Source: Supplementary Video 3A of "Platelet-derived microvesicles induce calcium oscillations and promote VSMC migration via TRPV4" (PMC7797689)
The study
The authors ask how microvesicles released by collagen I-activated platelets (PMVs) affect vascular smooth muscle cells (VSMCs), using cultured cells from rat thoracic aorta, a FRET calcium biosensor and wound healing assays.

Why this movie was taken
It belongs to a set testing possible sources of cytoplasmic calcium. The VSMC is in calcium-free medium and is filmed before and after PMVs are added; companion movies use 2-APB (an IP3 receptor blocker) or the solvent DMSO. The cell expresses a biosensor with ECFP and YPet; calcium binding changes its shape and raises FRET. Single panel: a heat map of the FRET/ECFP ratio, hot colours for high and cold colours for low ratio (cytoplasmic calcium), on a black background. Cells were serum-starved for 6 h beforehand. The methods give 30 s between images; the file has 90 frames, with no printed clock or scale bar. The frame at which PMVs are added is not stated.

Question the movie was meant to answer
In calcium-free medium, how does the FRET/ECFP ratio in the cell behave over time before and after PMVs are added?

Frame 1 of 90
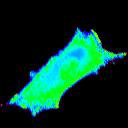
A vascular smooth muscle cell keeps its cytoplasmic calcium low, in general near 100 nM, by pumping the ion out across the plasma membrane and into the sarcoplasmic reticulum. Calcium can rise again through plasma membrane channels, or from the reticulum when a receptor activates phospholipase C and the resulting IP3 opens its release channels. Calcium-free medium takes away the first route, so a rise after platelet microvesicles arrive would have to draw mainly on internal stores, and a missing or weak rise would point to entry from outside. The stores may also slowly leak and empty in such medium, which could weaken a response.

This serum-starved cell appears to be at rest: the biosensor reports a low to middle FRET/ECFP ratio throughout, with no hot spot or wave front in the cell body. The cell is well spread and elongated, with tapered processes at both ends and a concave, taut-looking edge between its probable adhesion sites. A rounded, sharply bounded central area with a higher ratio is probably the nucleus. The ratio is lowest in an oval patch beside it, toward the broader end, which is probably perinuclear cytoplasm crowded with organelles. Extreme values at the thin margins are probably ratio noise where little sensor is present. A single frame cannot show whether this baseline is steady.

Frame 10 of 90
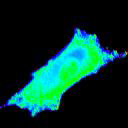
The cell holds its cytoplasmic calcium close to baseline for the first 3 minutes (at 30 s per image), with the body's biosensor ratio creeping up by about 6%. Extrusion and reuptake are probably balancing any leak from the stores. Whether microvesicles are present yet cannot be told.

Between two images at about 3 to 3.5 minutes the ratio then drops through the whole cell. The thick body and nucleus fall too, the body by about a sixth, and the thin margins fall most; by 4.5 minutes the body has recovered a little over a third of the loss. A drop this sudden, with the outline unchanged and the thinnest parts hit hardest, fits a change in background or focus better than a burst of calcium extrusion, though the ratio alone cannot decide.

The edge remains active: a small side protrusion withdraws, and another briefly extends from the same flank and has shortened to a bump, probably through local actin turnover, without a calcium change confined to that place.

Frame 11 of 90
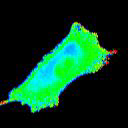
The cell shows no abrupt calcium release here: the biosensor ratio rises by about an eighth in the thick body and more at the margins, while the low-ratio perinuclear patch and the probable nucleus change little. This only brings the body back to its level of the third minute, before the sudden drop. In the companion 2-APB and DMSO films the whole cell steps up steeply within an image or two at about images 10 to 12, so microvesicles are probably added near this point, and this cell gives no such step. The strongest rise is in the thinnest tips and margins, where little sensor makes a changed background or focus the likelier cause.

The cell has also changed shape abruptly. The nucleus, low-ratio patch and upper flank sit displaced to one side, while the corners of the opposite flank move less and the edge between them is more deeply concave, as if spanning adhesions under actomyosin tension. The far process looks shorter. This is a lot of remodelling for 30 s, so filming was probably interrupted, perhaps to add microvesicles, with some stage shift; the frames cannot confirm that.

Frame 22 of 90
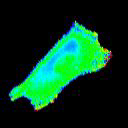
The cell's biosensor ratio climbs slowly for about 4 minutes and then jumps once, for a single image, near the end of the interval. The slow climb adds about a tenth to the body's ratio and then levels off. At 10 minutes the ratio rises by about a third of its value in the body within 30 s, in the nucleus, the low-ratio patch and the margins together, without a wave front or change of outline. In the next image, 30 s later, it is back, slightly below where it was. A whole-cell store release that rises and is cleared inside a minute could look like this. A one-image change in background or exposure could too, and a companion film also flickers between single images, so the jump is not secure evidence of release. Nothing sustained follows it.

During the slow climb the cell withdraws a long process. The thin tail at the narrow end still ran out of the field for the first minute or so, shortened to a stub over the next minute, and was gone a minute later, leaving a blunt lobe beside a curved edge. A fast start followed by little further change suggests that a tip adhesion gave way and actomyosin tension pulled the process in. The tail is gone before the jump, so the jump cannot have caused its retraction. More slowly, the adjacent flank loses its angular corner and its concave edge straightens, so the cell is probably redistributing its adhesions. The spike at the broad end also shortens.

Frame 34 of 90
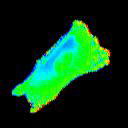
The cell's one-image jump does not recur, and over these 6 minutes its shape changes more than its biosensor ratio. The outer cytoplasm of the broad end and the lobe at the narrow end drift up slightly, while the probable nucleus and most of the thick body stay close to the level they had just before the jump. The low-ratio perinuclear patch persists, only becoming more wedge-shaped. No wave or spike appears in this interval. Hot rims confined to some margins fit thin, sparse sensor or slight misalignment between the ECFP and FRET images better than local calcium entry. If microvesicles are already present, any sustained store response is small.

Both ends remodel slowly. The narrow-end lobe keeps shortening and rounding, while the neighbouring corner extends outward into a point. The pointed tip at the broad end becomes a blunt edge. The cell is therefore not simply contracting; probably local actin assembly and adhesion turnover continue at near-resting calcium.

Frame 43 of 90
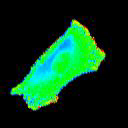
The cell keeps its calcium near baseline for another 4.5 minutes, with no sign of store release. The biosensor ratio in the thick body holds or eases slightly: cytoplasm beside the probable nucleus turns a little lower, so the nucleus stands out more, and the slight upward drift in the broad end does not continue. Hot and cold rims swap between opposite flanks within a minute near the end, which strengthens the case for ECFP/FRET image misalignment over calcium entry. If microvesicles are present, any store response remains too small or too brief to see here.

Remodelling continues slowly. The broad end's blunt lobe draws back and rounds, then becomes angular, while the point at the narrow end blunts within about 1.5 minutes. A new corner sharpens later on the concave flank, and the edge between it and the broad end bows further inward. The cell is probably shifting its load between adhesions under actomyosin tension, which need not require a global calcium rise.

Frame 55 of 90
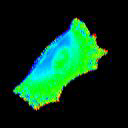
The cell still shows no store release over these 6 minutes; the biosensor ratio in its thick body eases slightly instead. By the end, cytoplasm around the probable nucleus and toward the broad end reads a little lower, and the low-ratio patch looks broader along the convex flank. Gradual calcium loss into calcium-free medium could do this, but so could YPet bleaching. The low rim on that flank appears as the opposite rim turns hot, so part of the change is probably misalignment.

The broad end remodels in the last two minutes or so: its angular lobe narrows into a spike that reaches slightly beyond the old edge, while the membrane on either side pulls inward and a smaller point stands out nearby. Actomyosin is probably retracting the edge between remaining adhesions, with some local actin extension at the tip. At the narrow end, the corner process shortens and the notch beside it fills in after an unsteady few minutes. The hot tips are thin, so they are poor evidence of local calcium signals.

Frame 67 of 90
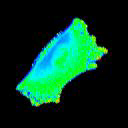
The cell still releases no visible wave of stored calcium, and the slow decline continues over these 6 minutes. Cytoplasm between the probable nucleus and the broad end, and toward the narrow end, reads slightly lower, and the nucleus itself loses contrast in the latest frame. The body's ratio is now about 14% below its broad maximum at about 7 to 9.5 minutes and back near its level in the opening minutes. The drift could therefore be the slow decay of a small calcium rise, as well as gradual calcium loss into calcium-free medium or YPet bleaching. The concave flank's rim turns from hot to cold late on, which fits changing image alignment rather than the end of local entry.

Both ends keep remodelling. At the broad end, a cleft opens between the spike and the neighbouring corner by about the third minute and persists while both tips hold their positions, so thin membrane is probably retracting between surviving adhesions. At the narrow end, both outer corners draw back gradually and the notch between them reopens, while the concave flank becomes more smoothly arched. Actomyosin tension can probably sustain this slow retraction without a global calcium rise.

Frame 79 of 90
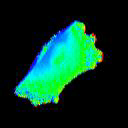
The cell still shows no store release over these 6 minutes, and its remodelling runs in both directions without one. The biosensor ratio in the thick body stays near its earlier level, perhaps slightly lower between the probable nucleus and the broad end. The low-ratio patch deepens twice, each time with hot rims on the facing edges, and partly recovers in between. Changing ECFP/FRET alignment across a sloping cell therefore probably explains much of this, which weakens the case for calcium loss on that flank.

At the broad end, the cleft fills within about 2 minutes while the spike shortens and blunts, so the earlier retraction there was reversible. Thin lamella probably spreads into the gap by local actin assembly as the spike's tip adhesion weakens. A notch then deepens beside the next lobe, separating it from its neighbour. At the narrow end, the convex-flank corner broadens from a point into a blunt lobe. Protrusion and retraction probably remain under local Rac and Rho control at near-resting calcium.

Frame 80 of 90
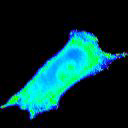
The cell almost certainly did not make this change in 30 s. A long process is back at each end, both flanks have moved, and the broad end has rounded, whereas the earlier retractions took minutes. Regrowing such processes normally requires actin assembly and new adhesions over many minutes. The elongated outline, the oval low-ratio patch toward the broad end and the sharply bounded nucleus with brighter spots match the cell of the opening minutes, and its outline comes closest to the tenth image. It is not a copy of any earlier image, so the film has probably jumped to out-of-order frames from soon after those minutes. An unrecorded gap with regrowth cannot be excluded.

The ratio is lower in all parts of the cell, by about a fifth in the body and in the nucleus, and is the lowest of the film so far. This should not be read as sudden calcium extrusion, because the two images are probably not neighbours in time. If this frame follows the tenth image, it continues the fall already seen there, and the later cell stood above it for most of the film. The frame therefore offers no evidence of store release by itself.

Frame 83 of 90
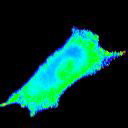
The cell's calcium may be rising slowly, from little change in the first 30 s to a modest climb over the next minute, when the body's ratio gains about a sixth. The biosensor ratio increases most clearly in the probable nucleus, the concave-flank cytoplasm and both ends of the thick body, while the low-ratio patch changes little. A slow rise without a wave or spike in calcium-free medium could reflect weak store release or leak, with the nucleus filling by diffusion through its pores. However, the ratio is still below that of the opening minutes, so this could also be recovery from a background or focus change.

The process at the broad end shortens slightly and a corner there sharpens, probably through local tension and adhesion turnover.

The shortening process and higher flanks lead toward frame 11, so these frames probably belong in the gap before it. That is also where the companion films place the likely addition of microvesicles, but the images here do not show it.

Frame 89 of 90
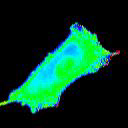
The cell still shows no large release of stored calcium; at most, its calcium edges up over these 3 minutes. The biosensor ratio in the thick body is nearly flat for the first minute or more, then gains about a tenth, while the low-ratio patch persists. The gain brings the body only back to its level in the opening minutes. Convex-flank cytoplasm rises, falls back and rises again between 30 s images, so part of this is probably alignment or focus. A weak store leak or release could add the rest.

Remodelling is clearer. The broad-end process thins and shortens, leaving a tip barely joined to the cell, while the nearby convex-flank corner extends outward and the edge between them straightens. The tip adhesion probably still holds while actomyosin draws membrane in behind it; its hot signal, with so little sensor, is poor evidence of calcium entry.

This shape moves further toward frame 11, so the abrupt change there more likely reflects out-of-order frames than fast remodelling during a pause.

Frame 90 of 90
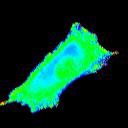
The cell ends the film with its cytoplasmic calcium still near baseline and no visible store release. Over this last 30 s the biosensor ratio in the probable nucleus and thick body is essentially unchanged, and the low-ratio patch persists. The convex rim reads higher while parts of the concave rim stay low or fall, which fits image alignment better than local calcium handling. The broad-end tip remains in place by its thin thread, so its adhesion probably still holds, but its extreme ratio has dropped, supporting sparse-sensor noise.

The outline is almost that of frame 11, so the film probably continues there. In that order the body's ratio climbs slowly from frame 80 to a level slightly above the opening minutes, jumps for the single image of frame 21 and then declines. The cell never makes the steep, lasting step seen in the companion 2-APB and DMSO films. This is consistent with a response to microvesicles that depends mainly on entry from outside, with at most a weak store contribution. It does not prove it: the addition is unmarked, the one-image jump is unexplained, spikes between images could be missed, and nothing here shows that the stores were still full.

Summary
A vascular smooth muscle cell balances calcium leak and entry against extrusion and reuptake into the sarcoplasmic reticulum. In calcium-free medium, any large rise must come mainly from internal stores. Frames 80–90 restore the early elongated outline with both long processes and lead into frame 11, so the likeliest true order is frames 1–10, 80–90, then 11–79. File times across these breaks are therefore doubtful.

In that order the body's biosensor ratio creeps up over frames 1–7, drops by about a sixth in one image at frame 8, and is lowest at frames 80–81. It then climbs for about 8 minutes, passing its opening level around frame 11 and levelling off roughly a tenth above it by frames 15–20. In frame 21 alone the ratio jumps by about a third throughout the cell and is back in frame 22. A slow decline to about the opening level follows through frame 79.

Meanwhile the cell withdraws its narrow-end tail (frames 13–18) and repeatedly reshapes both ends, probably through actomyosin tension and adhesion turnover.

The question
Partly answered. In calcium-free medium the FRET/ECFP ratio shows no steep, lasting step (frames 10, 80, 90, 11 and 22), only a dip, a slow low rise and a slow decline. The companion 2-APB and DMSO films step up within an image or two at about images 10 to 12, so PMVs were probably added here at the break after frame 10. A weak rise fits a response that depends mainly on entry from outside; in airway smooth muscle, a PDGF-induced calcium rise was likewise severely inhibited without calcium in the medium (PMC11048225). Caution is needed: the addition is unmarked, this film is out of order, and companion films repeat images. The file labelled DMEM control also steps up strongly, so labels may be unreliable. Whether frame 21 is a brief store release or an imaging change cannot be settled. Store filling was not tested, and one cell is shown.

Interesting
1. The cell retracts and re-extends edges while the body ratio slowly declines (frames 43–79), and its tail is already gone before the jump at frame 21. Rho kinase and Rac may control this locally. I am fairly sure that no large calcium change accompanies it, but not of the mechanism or of any PMV effect. Test with faster imaging, Y-27632, BAPTA-AM and vehicle controls.

2. A low-ratio patch persists beside the probable nucleus, which often reads higher than nearby cytoplasm. This could reflect organelle crowding, local pH or real calcium differences. The pattern is clear, but its cause is uncertain, and misalignment contributes near the rim. Test with nuclear and reticulum markers, a calcium-insensitive sensor, and calibration with ionomycin at set calcium levels.

3. The ratio climbs slowly from frame 80 to about frame 16 and jumps once at frame 21. Store leak or weak IP3-driven release could cause either, but a background or focus change could too; my confidence is low. Test with the separate ECFP and FRET images, imaging every second, vehicle-only cells, 2-APB in calcium-free medium, and late thapsigargin to check that stores remain filled, then calcium re-addition to reveal entry.

